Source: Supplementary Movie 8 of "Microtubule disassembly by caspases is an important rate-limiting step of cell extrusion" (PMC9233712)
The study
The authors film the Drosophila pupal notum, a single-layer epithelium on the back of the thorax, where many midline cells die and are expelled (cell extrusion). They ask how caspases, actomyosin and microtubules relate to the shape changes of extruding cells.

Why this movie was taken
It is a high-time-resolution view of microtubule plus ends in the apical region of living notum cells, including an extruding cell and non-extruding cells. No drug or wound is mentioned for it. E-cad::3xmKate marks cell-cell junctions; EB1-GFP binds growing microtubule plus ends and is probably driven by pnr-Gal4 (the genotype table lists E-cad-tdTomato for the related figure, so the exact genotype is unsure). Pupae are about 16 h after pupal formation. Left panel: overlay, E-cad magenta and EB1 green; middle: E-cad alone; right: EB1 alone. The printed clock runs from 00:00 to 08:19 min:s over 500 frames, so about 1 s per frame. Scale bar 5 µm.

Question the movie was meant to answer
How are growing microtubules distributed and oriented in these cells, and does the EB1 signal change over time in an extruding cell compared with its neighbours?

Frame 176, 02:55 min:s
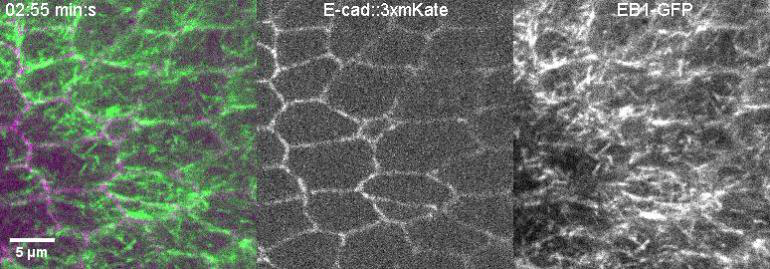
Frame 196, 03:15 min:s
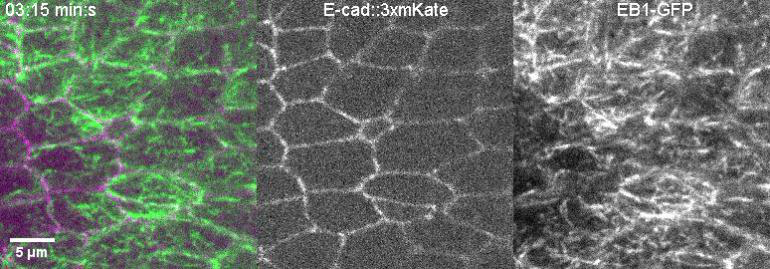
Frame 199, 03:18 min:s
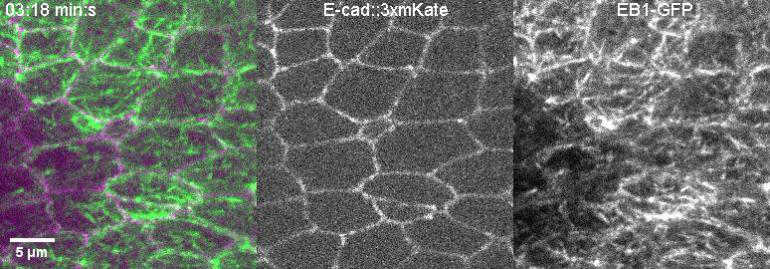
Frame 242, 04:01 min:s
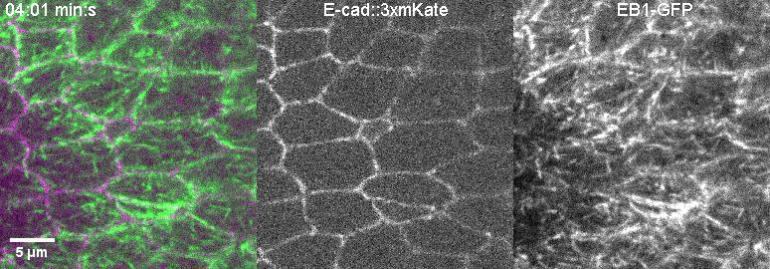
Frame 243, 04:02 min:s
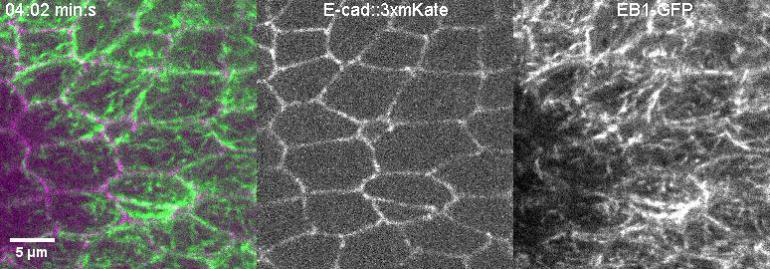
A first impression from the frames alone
One short junction keeps an EB1 hot spot for minutes while other border tracks disperse in tens of seconds. Seen in frames: a compact bright EB1 streak, roughly 1-2 µm long, lies at almost the same place on this border in nearly every sampled still from 02:55 to 05:42. This holds across the apical focal jumps at 03:16, 04:02, 04:33 and 05:20. EB1 is also strong there at 01:11-01:39 and again at 07:50-08:19. The notes concluded that border tracks last tens of seconds, so this site is an exception. Established: EB1 caps on growing ends are short-lived and move. Inference: the cortex here may capture plus ends, hold a stable bundle on which ends keep regrowing, or seed microtubules from an anchored focus. The site belongs to a direct neighbour of the closing cell, but nothing shows that this matters.

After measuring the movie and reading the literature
Persistent EB1 patch on an ordinary cell border
One short cell border does keep a bright patch of growing microtubule ends for nearly three minutes, but 6 of the 45 other borders measured in the same field do the same, so the border is not special.

What cannot be tested comes first: this movie has no photobleaching, no microtubule-lattice marker and no anchor protein, so neither capture nor anchored seeding can be shown or fully excluded. What can be tested is whether this border is an exception, and it is not.

Microtubules in the notum grow in many directions near the apical surface and often along the cell's own rim. I tracked 46 junctions through 500 frames. At the reader's border a fixed 1.4 µm window stayed more than 30 grey levels above its flanks in all 150 usable frames between 176 and 343, with its peak near one place in 88% of frames. None of 1,010 interior patches came near this. The movie is described as concatenated with hand-moved focus, but comet patterns carry across the jumps, so the persistence looks real.

However, 7 of 46 junctions, this one included, pass the same criterion. Changing threshold or using a brightness ratio leaves it in company, or fails it while others pass. It ranks fifth in contrast, fourth in compactness and eleventh over the whole movie, and passes in 4 of 13 sliding windows, against 13 of 13 for border 5-12. This is the refuting condition the reader set. One measurement favours the reader: its mean flank ratio is first of 46, probably because it borders a dark, differently focused area.

The patch is not constant: four bursts and slanted tracks of both directions appear in 168 s. Its peak lies about 0.26 µm on the upper cell's side in 15 of 16 time blocks, and that cell never touches the closing cell (0 of 50 time points). A link with the direct neighbour is therefore unsupported, in the single extrusion seen.

I infer ordinary growth along the rim, refilled by successive microtubules. Borders within 30 degrees of horizontal are lit more often (median 81%, n=22) than steeper ones (42%, n=24), consistent with shallow-angle zipping of EB1 comets in fly embryos (PMC5093320). Against this, longer junctions also score higher, and two of the seven passing borders are steep.

Movie 10 offers weak repetition, 1 of 4 junctions at one-minute sampling. The source text passages, Figs 3 and 5 and Supplementary Figs 3 and 4 show no junctional dwell measurement. What remains new is small: minutes-long EB1 occupancy at a minority of borders in one notum movie.

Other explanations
1) Plus-end capture or an anchored seeding focus at this site (about 8%). For: fixed position in 88% of frames, well above interior patches. Against: 6 other junctions match, it passes in only 4 of 13 windows, bursts, both track directions. Needs Patronin/Shot and lattice co-imaging; cannot be run.
2) Tissue tilt/focus as main cause (about 10%; it may well add to the prominence). For: the site borders a dark area that changes with z jumps; its flank ranks 36/46 in brightness; averaged flank ratio ranks it first, absolute contrast only fifth. Against: persistence survives small focus changes.
3) Lattice-bound EB1-GFP from overexpression, a static bundle (about 5%). For: bright part is not resolved into comets. Against: bursts and slanted tracks. Needs FRAP; cannot be run.
4) Response of the direct neighbour to extrusion (about 2%). Against: patch is on the cell-14 side (15 of 16 blocks) and cell 14 never touches cell 22 (0 of 50); the 5-12 border, neither of whose cells neighbours cell 22, persists longer. One extruding cell only, so no general test.
Repeated frames, saturation: no near-duplicate frames, 0.5% of EB1 pixels >250.

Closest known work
PMC5093320 (opened, passages), nearest: in fly embryonic epidermis EB1 comets meeting borders at <30 degrees zip along the membrane, >60 degrees undergo catastrophe, giving dynamic aligned bundles. Same: growth along borders. Differs/left as new: only the minutes-long EB1 occupancy of fixed border windows in pupal notum, 7 of 46 junctions in one movie; no dwell time in the passages read.
PMC11234378 (opened, passages): microtubule bundles along adherens junctions in amnioserosa; different tissue, no EB1 dwell found.
PMC7920549 (not opened; abstract): robust microtubule self-organisation in epithelia.
PMC4943857 (not opened; abstract): cortical Patronin/Shot foci in the oocyte, relevant only to rival 1.
PMC9233712 (source, opened).

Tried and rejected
Mean flank ratio put 14-21 first of 46, which favours the reader; but a ratio threshold still lets 7 junctions pass at 1.25. Whole-window autocorrelation did not single it out. Splice test at 14 jumps found no pattern break. Kymograph-gradient speeds are biased by blurred stationary signal and not used. Movie 10 tracking gave only 4 junctions. The orientation effect is partly confounded with length; it survives a length limit but p values treat junctions as independent.

